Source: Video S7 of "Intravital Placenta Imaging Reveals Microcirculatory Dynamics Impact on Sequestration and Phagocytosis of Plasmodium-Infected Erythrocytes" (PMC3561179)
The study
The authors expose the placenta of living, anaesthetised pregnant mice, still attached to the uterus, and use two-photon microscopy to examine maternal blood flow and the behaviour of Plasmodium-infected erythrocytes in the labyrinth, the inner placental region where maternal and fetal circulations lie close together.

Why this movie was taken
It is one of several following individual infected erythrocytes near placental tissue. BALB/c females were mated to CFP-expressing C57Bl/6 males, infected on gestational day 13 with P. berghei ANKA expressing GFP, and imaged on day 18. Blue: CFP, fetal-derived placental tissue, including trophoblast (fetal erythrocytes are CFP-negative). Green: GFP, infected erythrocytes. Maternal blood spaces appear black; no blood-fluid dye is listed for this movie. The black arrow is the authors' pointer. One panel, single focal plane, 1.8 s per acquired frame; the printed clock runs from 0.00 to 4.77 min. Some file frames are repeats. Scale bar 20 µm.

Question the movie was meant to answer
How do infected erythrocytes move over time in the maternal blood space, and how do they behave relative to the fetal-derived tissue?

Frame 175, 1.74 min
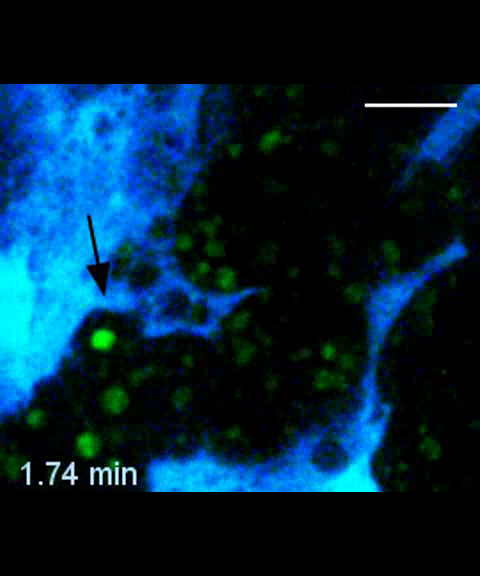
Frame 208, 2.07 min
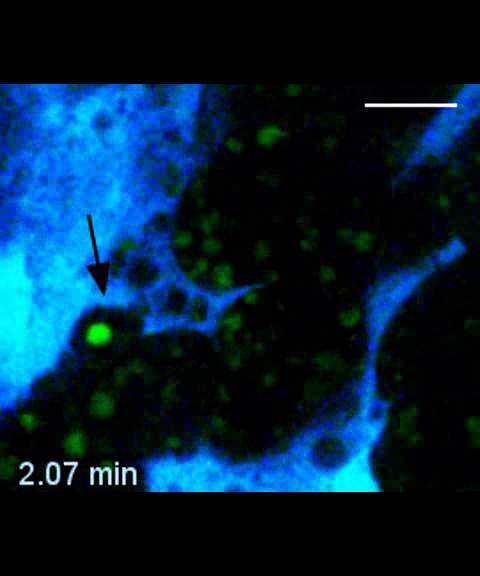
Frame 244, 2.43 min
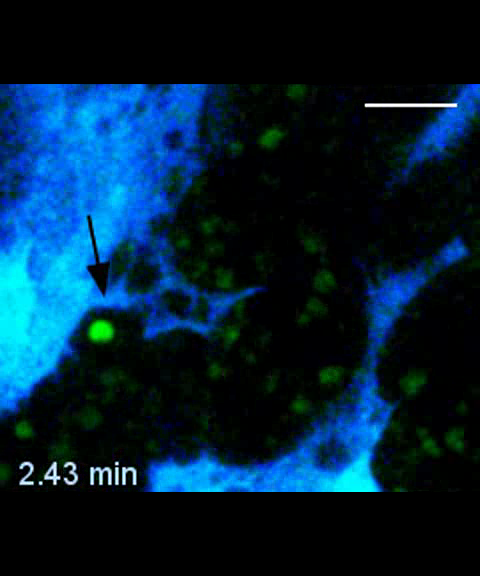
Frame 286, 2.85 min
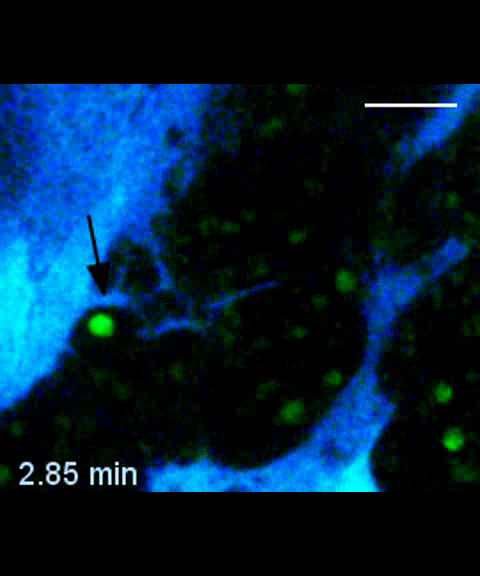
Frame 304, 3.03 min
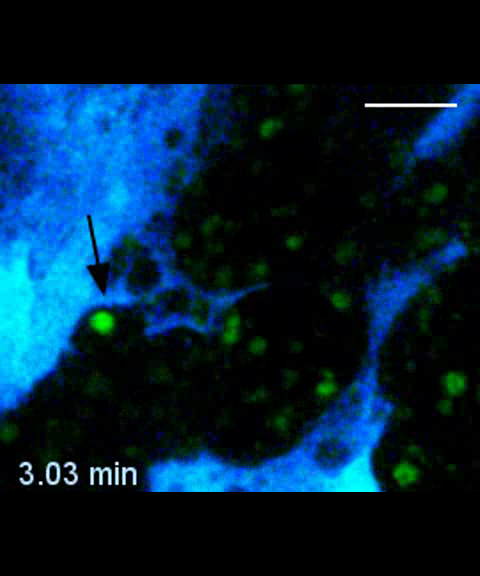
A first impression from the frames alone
Inward creep of the bay cell looks independent of local flow. Seen: after separating from its neighbours, the bay cell keeps moving toward the head of the bay. Notes 11-15 give about 0.04, 0.04, 0.03, 0.055 and 0.03 µm/s over successive intervals. Neighbouring cells over the same period slow to near rest (about 2.4-2.85 min), restart (about 3.0 min) and slow again. They head away from the bay along the tissue mass, while the bay cell goes inward. Established: erythrocytes cannot crawl. Inference: an eddy driven by the neighbouring stream should weaken and recover with it, so a steady creep fits that explanation poorly. Other possibilities are an unseen outlet at the head of the bay drawing plasma inward until the cell plugs it, an out-of-plane tether or trophoblast process pulling it in, or slow tissue motion. Retention began with 2-3 µm of dark gap, so the pull or trap may come before visible contact.

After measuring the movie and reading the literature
Infected cell drifts slowly into a tissue pocket
In one movie of a living mouse placenta, one parasite-infected red blood cell drifted about 6 µm into a tissue pocket until it touched the wall, and before contact its speed did not clearly follow the changing speed of the nearby blood stream.

The two tests that would settle this claim, flow measured inside the bay and a z-stack of its wall, cannot be run on this movie. What follows rests on one cell, one pre-contact dip in flow and one focal plane.

An erythrocyte cannot crawl, so one drifting into a blind-looking pocket must be carried, pulled or moved with the tissue. Tracking every acquired image confirms the drift: about 5.8 µm from 1.74 to about 3.95 min, averaging 0.046 µm/s. The main tissue mass moves about 0.1 µm or less. The bay ceiling retreats 1.4 µm the same way, a quarter of the travel, and the gap still closes by 4 µm.

The neighbours were partly misread. The stream halves only at 2.58-2.82 min, recovers at 2.85-3.12 and falls again at 3.2-3.7. The bay cell does not slow in the dip, but it does quicken in the recovery. Its stop overlaps the second slowdown, by when it is reaching the wall, so that episode tells us nothing. Before contact its correlation with the stream is 0.20, below the 0.72-0.92 simulated for full coupling. Yet only 8 of 14 neighbours, and 6 of 9 streaming ones, reach 0.5 with the stream, and the simulation ignores tissue jiggle. Tight coupling looks unlikely; weak or local coupling is not excluded.

Slow, uncoupled drift also need not be special: 3 of 5 slow neighbours show none of the stream's rhythm. Meanwhile the adjoining bridge loses three quarters of its in-plane area, and the cell's wobbles follow the ceiling before contact, r=0.77, though only 0.34 over the longer window, and not the bridge area. The cell brightens after entry while its companion dims. I favour passive carriage in slow three-dimensional displacement beside a changing or defocusing wall, ending at contact. That cause is inferred; a drain or thread is neither seen nor excluded.

The source paper follows this same cell. Fig 7D marks 'moving towards trophoblast', and the text suggests rolling contact. Its coarse manual track reads mostly zero where registered tracking finds creep. The cell was about 4 µm clear of the ceiling when its sideways travel ended, which weakens rolling on that ceiling as the cause, although a surface above or below the plane could not be seen. No opened movie tests the point (0 of 4), and limited searches found no report of it. The approach is published; the apparent decoupling is unreported but weakly established.

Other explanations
(a) Eddy or branch flow driven by the visible stream: about 15%. For: the cell enters with the stream, quickens in the one pre-contact restart (0.044 to 0.069), and 6 of 14 neighbours also show r below 0.5. Against: r=0.20 where full coupling predicts 0.72-0.92, and no slowing in the one pre-contact dip. Seen: the lack of correlation. Untested: flow inside the bay itself.
(b) Unseen outlet plugged by the cell: about 10%. For: persistent inward motion and stop at the wall. Against: no opening visible; contact with a closed wall explains the stop equally. Needs dye and z-stack; cannot be run.
(c) Tether or trophoblast process: about 7%. For: weak dependence on flow. Against: no blue process seen across the gap. Needs a membrane label; cannot be run.
(d) Focal or tissue drift only: about 8%. For: bridge fading, ceiling retreat, shared jiggle. Against: the gap still closes 4 µm and the main mass moves about 0.1 µm or less.
(e) Pushing by unlabelled packed erythrocytes is included in the passive class and untestable here.

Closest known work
Nearest opened: PMC3561179, the source. Same cell, same movie, and already reports its approach, slowing and arrest. Left as new: sub-resolution creep after 136 s, quantified gap closure, about 4 µm of clear space when sideways travel ended, and no detectable coupling to the stream (1 cell).
PMC4881162 (opened, passages): ex vivo human perfusion, VAR2CSA-dependent accumulation, cites the source for low flow; no single-cell tracks in the passages read.
PMC6305765 (opened by keyword): hits only cite the source.
Abstract openings only, leads rather than tests: PMC5244422 (modelled vortices in human intervillous space), PMC12372862 (printed cotyledon flow), PMC13604559 (low-shear side chambers, red cell aggregation), PMC8952688 (through-slit hydrodynamic traps).

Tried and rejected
Registration including the static arrow was replaced by arrow-free patches; a fixed-threshold margin by a half-maximum ceiling. Unsigned speeds gave r=0.27 detrended, 0.36 raw. Stream estimates over other windows gave detrended r from -0.22 to 0.26, and lagged r up to 0.53 in windows that include the wall stop; before contact the best-lag value is inside the null. Single tracks against the bay cell ranged from -0.74 to 0.66, too scattered to use. Block-match quality below the bay fell to 0.43-0.6 at 2.5-3.1 min, so the dip there is less certain than in mid-space. Failed runs: checks, and the end of a check.

